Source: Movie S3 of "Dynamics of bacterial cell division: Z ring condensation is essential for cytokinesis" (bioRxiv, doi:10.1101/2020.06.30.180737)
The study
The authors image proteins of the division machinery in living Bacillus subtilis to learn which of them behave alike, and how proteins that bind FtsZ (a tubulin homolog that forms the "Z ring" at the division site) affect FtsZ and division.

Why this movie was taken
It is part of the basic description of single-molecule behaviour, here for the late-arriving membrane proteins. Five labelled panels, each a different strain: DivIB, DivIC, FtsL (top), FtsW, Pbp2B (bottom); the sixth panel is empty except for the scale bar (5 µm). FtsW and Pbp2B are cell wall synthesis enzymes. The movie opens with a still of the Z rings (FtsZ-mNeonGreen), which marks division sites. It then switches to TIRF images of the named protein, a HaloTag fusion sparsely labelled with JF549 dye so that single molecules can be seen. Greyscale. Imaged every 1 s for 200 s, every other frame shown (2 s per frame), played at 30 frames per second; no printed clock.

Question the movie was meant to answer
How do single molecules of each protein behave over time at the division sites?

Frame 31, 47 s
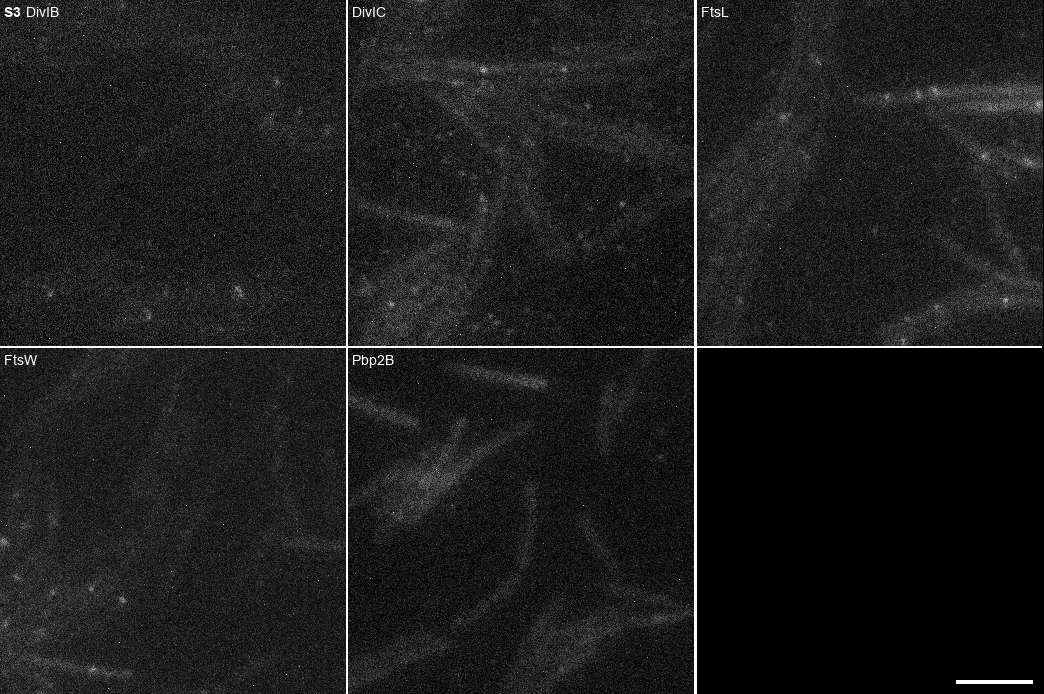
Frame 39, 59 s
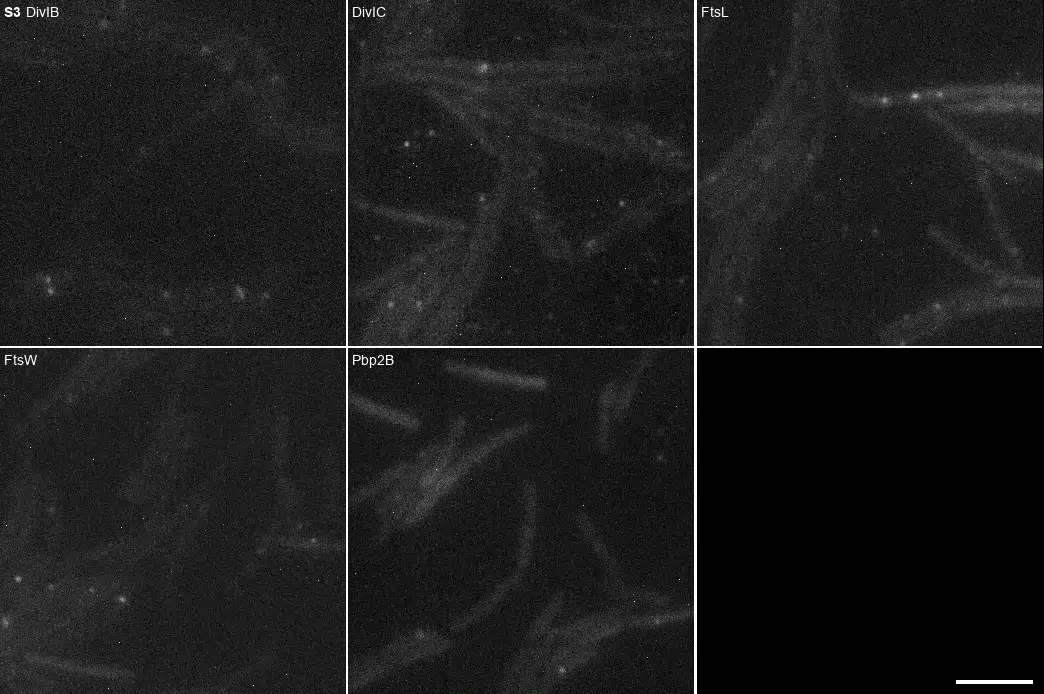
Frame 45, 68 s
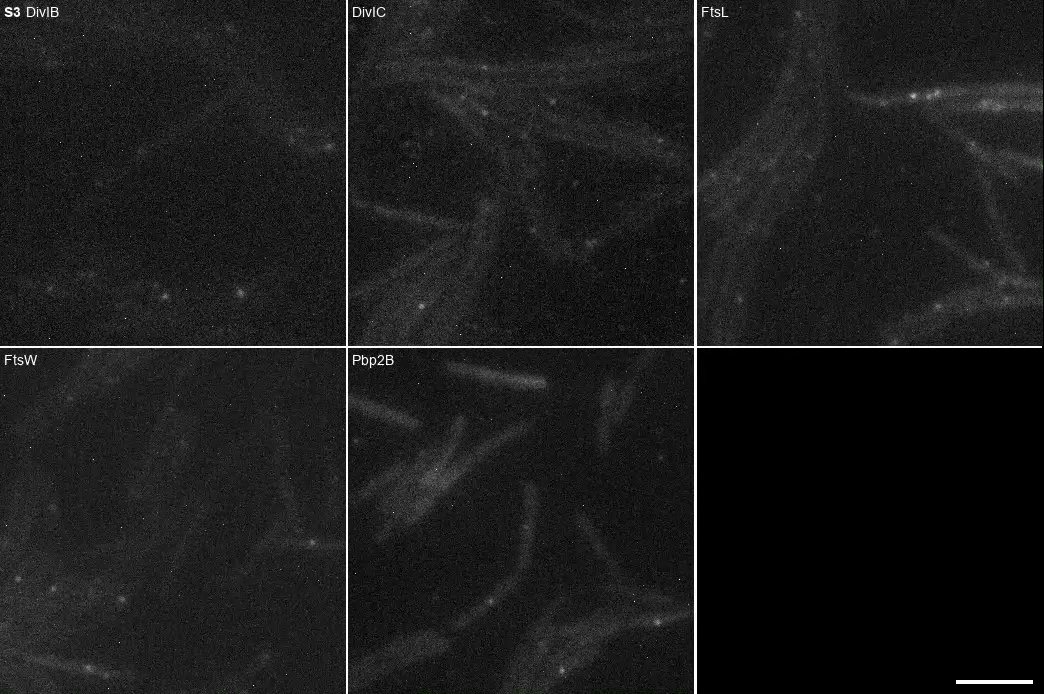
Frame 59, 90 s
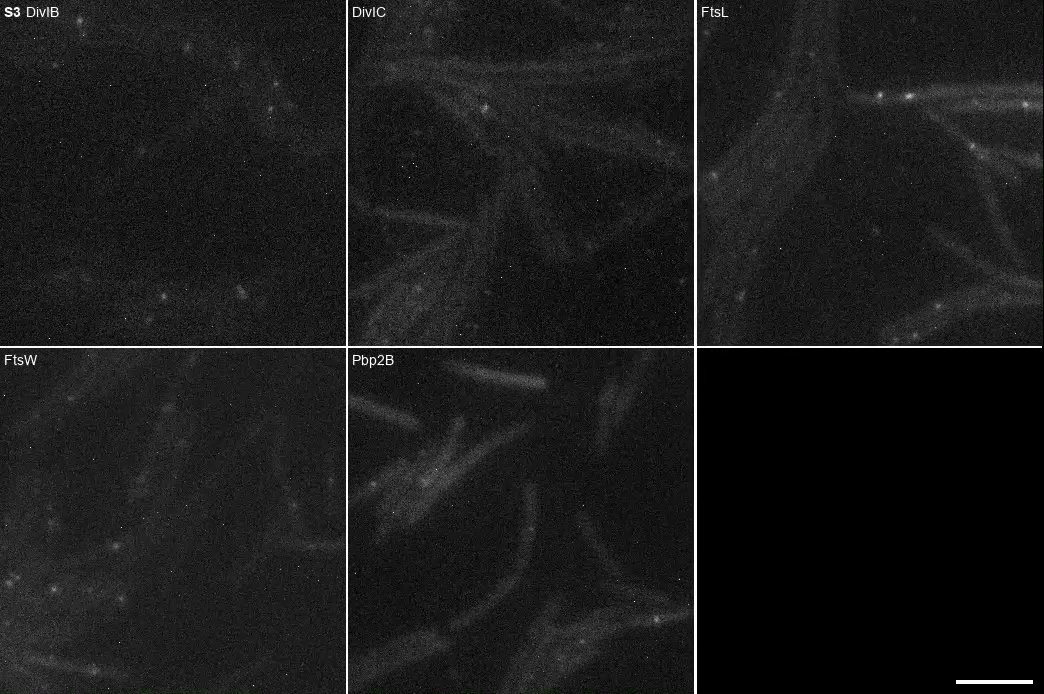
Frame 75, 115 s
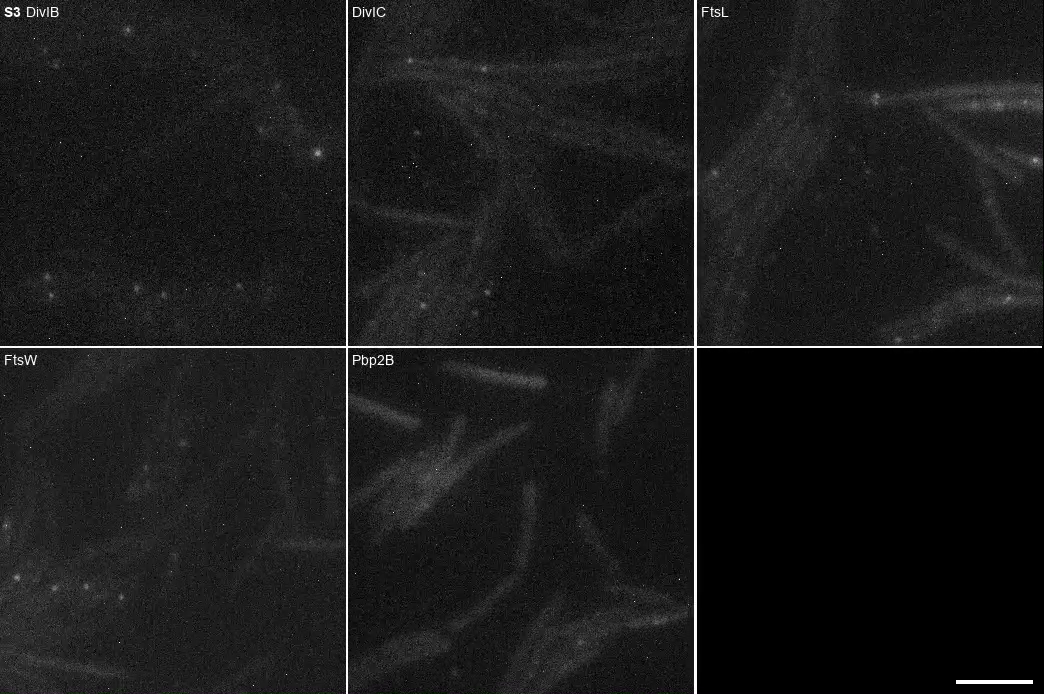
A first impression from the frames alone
All five late proteins run along the division ring at similar slow speeds, and also have held molecules. In the frames, single molecules of every strain move one way across the cell at marked division sites, mostly at 10-20 nm/s. My track measurements gave medians of 11-14 nm/s per strain, with held molecules alongside. Published values are about 13 nm/s for Pbp2B driven by septal synthesis and 27 nm/s for FtsZ treadmilling (both cited in the notes). Three non-enzymatic proteins moving like the two synthesis enzymes suggests one complex carried by wall synthesis. That is inference, because the proteins are in separate strains and FtsZ was not followed during the runs.

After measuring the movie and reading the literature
Five division proteins glide along the division ring
Some single molecules of five late division proteins glide slowly across the bacterial division site, as the source paper itself reports, although the runs in this movie look slower than its speed table and not every molecule moves.

Two tests the interpretation needs cannot be run on this movie: co-travel of two proteins in one ring, and a change of motor by drug or mutant. What follows concerns what can be seen, in one field per strain.

In Bacillus subtilis, late membrane proteins reach the division site after FtsZ and build the septal wall. The first reader reported that five of them run along the ring at 11-14 nm/s, with held molecules alongside, as one complex carried by wall synthesis.

Runs are present. Kymographs along the rings show diagonal streaks in all five panels. By track, 50 of 267 are directional, at medians of 11.5-14.3 nm/s, against 0 of 41 for stationary SepF and ZapA. The third control, EzrA, gave 6 of 28. Including it leaves a pooled difference (p=0.047) but no strain significant alone by that test. I attribute EzrA's hits to linking errors in crowded rings, untested. Most runs follow the ring axis (26 of 32), though FtsL only 3 of 6. Drift is negligible.

Held molecules are less general than claimed. Of 199 isolated tracks, 90 stayed within 250 nm. For FtsL, FtsW and Pbp2B they are 2.3-4.4 times denser on rings than elsewhere in cells; for DivIB and DivIC only 1.5 and 1.3 times, so background may explain most.

Speed is insecure. Split into runs, medians are 13-17 nm/s for four proteins and 25 for Pbp2B (p=0.055, 11-22 runs each). Simulated spots were recovered at most 7% slow.

The finding is the paper's own: caption, text, Fig 1C-D and Table S3 report it, and Fig 4D and S9 extend it for Pbp2B. The table gives 24-27 nm/s, faster than most runs here, especially DivIC. Two molecules seem to be those printed in Fig 1C, turning at matching times, so the movie clock looks right. Hand selection of kymographs is a possible cause, not a demonstrated one.

The interpretation is partly supported. Wall synthesis drives Pbp2B elsewhere: penicillin G abolishes its runs, arresting FtsZ only slows them (PMC10994842). Extending this to the other four is inference. The reader's speed argument fails: 13 nm/s was measured at 30 °C, and in rich medium at 37 °C Pbp2B and FtsZ speeds overlap; the source imaged at 37 °C.

Little is left as new: possible pauses in FtsL and FtsW, and turns, both counted for Pbp2B in that later paper. Tracking all five around vertical cells, with and without penicillin G, would test it.

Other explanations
1) FtsZ treadmilling is the main motor: about 0.2. For: Table S3 gives 24.1-26.7 nm/s, near FtsZ control 28.5. Against: PMC10994842 calls the overlap a coincidence of rich medium at 37 °C; the source used CH medium at 37 °C. The reader's 13 (measured at 30 °C) against 27 nm/s mixes conditions, so speed cannot separate the motors.
2) Drift or cell movement: under 0.05. Drift is under 0.4 nm/s; runs go both ways in one panel.
3) Mislinking or diffusion: explains some counted tracks (EzrA 6/28; short fast Pbp2B runs; off-axis FtsL 3/6), but under 0.05 for the continuous kymograph streaks.
4) Held molecules are background (dye on glass, slow molecules elsewhere in the cell): about 0.6 for most held tracks in DivIB and DivIC, where ring density is only 1.5 and 1.3 times off-ring cell density; about 0.2 for FtsL, FtsW and Pbp2B (2.3, 2.8, 4.4 times).
5) Wrong movie clock or scale explains slow speeds: about 0.05. Two kymographs (DivIC zigzag, Pbp2B V) look like the molecules in Fig 1C, turning at about the same times, near 30 and 146 s and near 67 s (matched by eye).

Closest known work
Nearest: the source preprint 10.1101/2020.06.30.180737 (opened: text passages, Figs 1 and 4, supplement): same movie, same claim.
PMC10994842, Whitley 2024 (opened, passages): Pbp2B around the ring; processive 13.4 nm/s at 30 °C, immobile 38% of the time, 29% of runs end in a change of direction, runs abolished by penicillin G; cites the five proteins moving together. Differs: vertical cells, drugs, Pbp2B motion only (FtsW only for copy number).
PMC9525312 (not opened; abstract): E. coli FtsN ~9 nm/s with active FtsWI. PMC6386697 (not opened; abstract): S. pneumoniae PBP2x:FtsW. PMC7614612 (not opened; abstract): structure of the homologous complex.
Left as new: at most uncounted holds and turns in the partners, and a speed discrepancy.

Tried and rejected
Movie S1 as speed calibration: quartiles 22/44/44 nm/s from 21 windows, scattered and contaminated by scale bar and label; discarded. Minimum track length as cause of slow speeds: rejected by injected spots. Automatic whole-kymograph tracing jumps between spots; on the DivIC legs it gave 5-10 nm/s, slower than my eye readings of Fig 1C (13-15), so eye readings are rough. The looser run criterion gave EzrA 14 runs and ZapA 5, so it was not used as evidence of transport. Held molecules as a general state of all five: narrowed after the density check. The journal version was not found in PMC.

